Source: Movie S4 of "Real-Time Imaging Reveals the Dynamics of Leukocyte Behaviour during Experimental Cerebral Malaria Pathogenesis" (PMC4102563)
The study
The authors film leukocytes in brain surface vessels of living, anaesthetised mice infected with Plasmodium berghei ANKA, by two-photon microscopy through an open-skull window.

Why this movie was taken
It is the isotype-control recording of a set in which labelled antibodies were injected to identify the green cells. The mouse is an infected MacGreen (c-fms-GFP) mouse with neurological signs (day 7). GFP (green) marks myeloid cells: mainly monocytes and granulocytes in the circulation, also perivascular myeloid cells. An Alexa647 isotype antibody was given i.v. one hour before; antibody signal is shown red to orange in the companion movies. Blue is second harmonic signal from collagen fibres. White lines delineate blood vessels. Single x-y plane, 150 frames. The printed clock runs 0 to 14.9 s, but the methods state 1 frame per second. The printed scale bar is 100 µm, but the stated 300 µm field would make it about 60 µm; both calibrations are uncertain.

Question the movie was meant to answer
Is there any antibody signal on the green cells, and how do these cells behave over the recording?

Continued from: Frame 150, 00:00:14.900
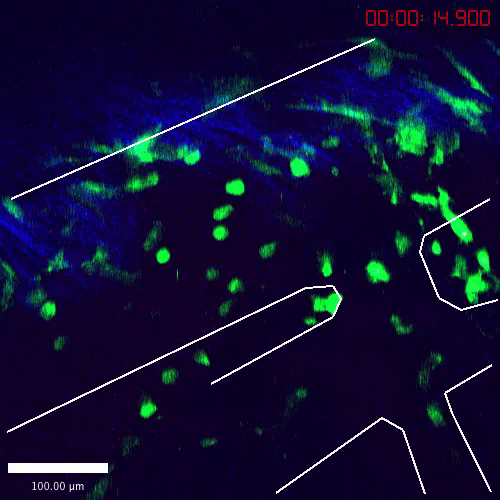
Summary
In these inflamed brain vessels, endothelium holds many GFP+ myeloid cells for most of the recording (0 to 14.9 s on the clock, about 150 s at 1 frame per second), while many others pass or make failed contacts. Presumed perivascular macrophages near the wall and collagen keep their places to within a few micrometres.

Many adherent cells are not still. The mid-trunk pair, its neighbour and the lower-branch cell creep about 13 to 36 µm, or 5 to 15 µm/min across both scales. The smaller round cell beneath the collagen creeps faster, about 15 to 25 µm/min, then slides about 10 to 20 µm near 13.5 to 14.1 s and is held again. The far-left cell made a similar slide at 9.0 to 9.7 s. Other attached cells barely move, so whole-field drift cannot explain this.

True turnover is sparse. A round cell at the collagen border, attached from the start, left at 2.0 s. One cell held beside the branched perivascular cell from 3.7 to 5.4 s, and another beyond the branch tip from about 3.4 to 6.3 s; both then left. Many other flickers reflected tissue moving through focus.

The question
The movie shows no isotype signal on intravascular GFP+ cells. In the companion Ly6C movie, bright antibody puncta sit on many cells; none like them appear here. As a control it answers clearly for this plane, but only partly overall: weak binding could fall below detection, and specificity depends on matched companion settings, which the movies cannot show.

On behaviour, the cells fall into stationary, creeping, slipping and briefly touching groups. Few passing cells are at the same place one frame later. Those that can be paired between frames in the trunk mostly travel away from the branches at tens of µm/s, broadly the direction in which attached cells creep and slip. Uncertain scale and clock limit all speeds, and focus motion blurs some arrivals and departures. GFP alone cannot separate monocytes from granulocytes.

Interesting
1. Adherent cells creep in the direction of passing traffic while some neighbours stay (0 to 14.9 s). The speed resembles monocyte patrolling in microvessels, about 12 µm/min (PMC5742122), but passive slipping under flow could look the same. I am sure they move, less sure it is active. Track cells in drift-corrected z-stacks with labelled plasma, then block LFA-1, Mac-1 or VLA-4.

2. Two attached cells slip by about a cell diameter or more and are caught again without leaving the wall (9.0 to 9.7 s and 13.5 to 14.1 s). Bonds may fail and re-form under flow. Confidence in the motion is high; the bond explanation is a guess. Image faster with measured local flow, and compare slip frequency after blocking selectins or integrins.

3. A tiny pale spot stays in the branched perivascular cell for most of the recording, becoming clearer with time. It is raised in all three channels, unlike the orange Ly6C puncta, so autofluorescent material or detector saturation is more likely than engulfed IgG. Confidence is moderate. Inspect the separate channels, repeat without antibody, and stain fixed tissue for injected IgG in lysosomes.

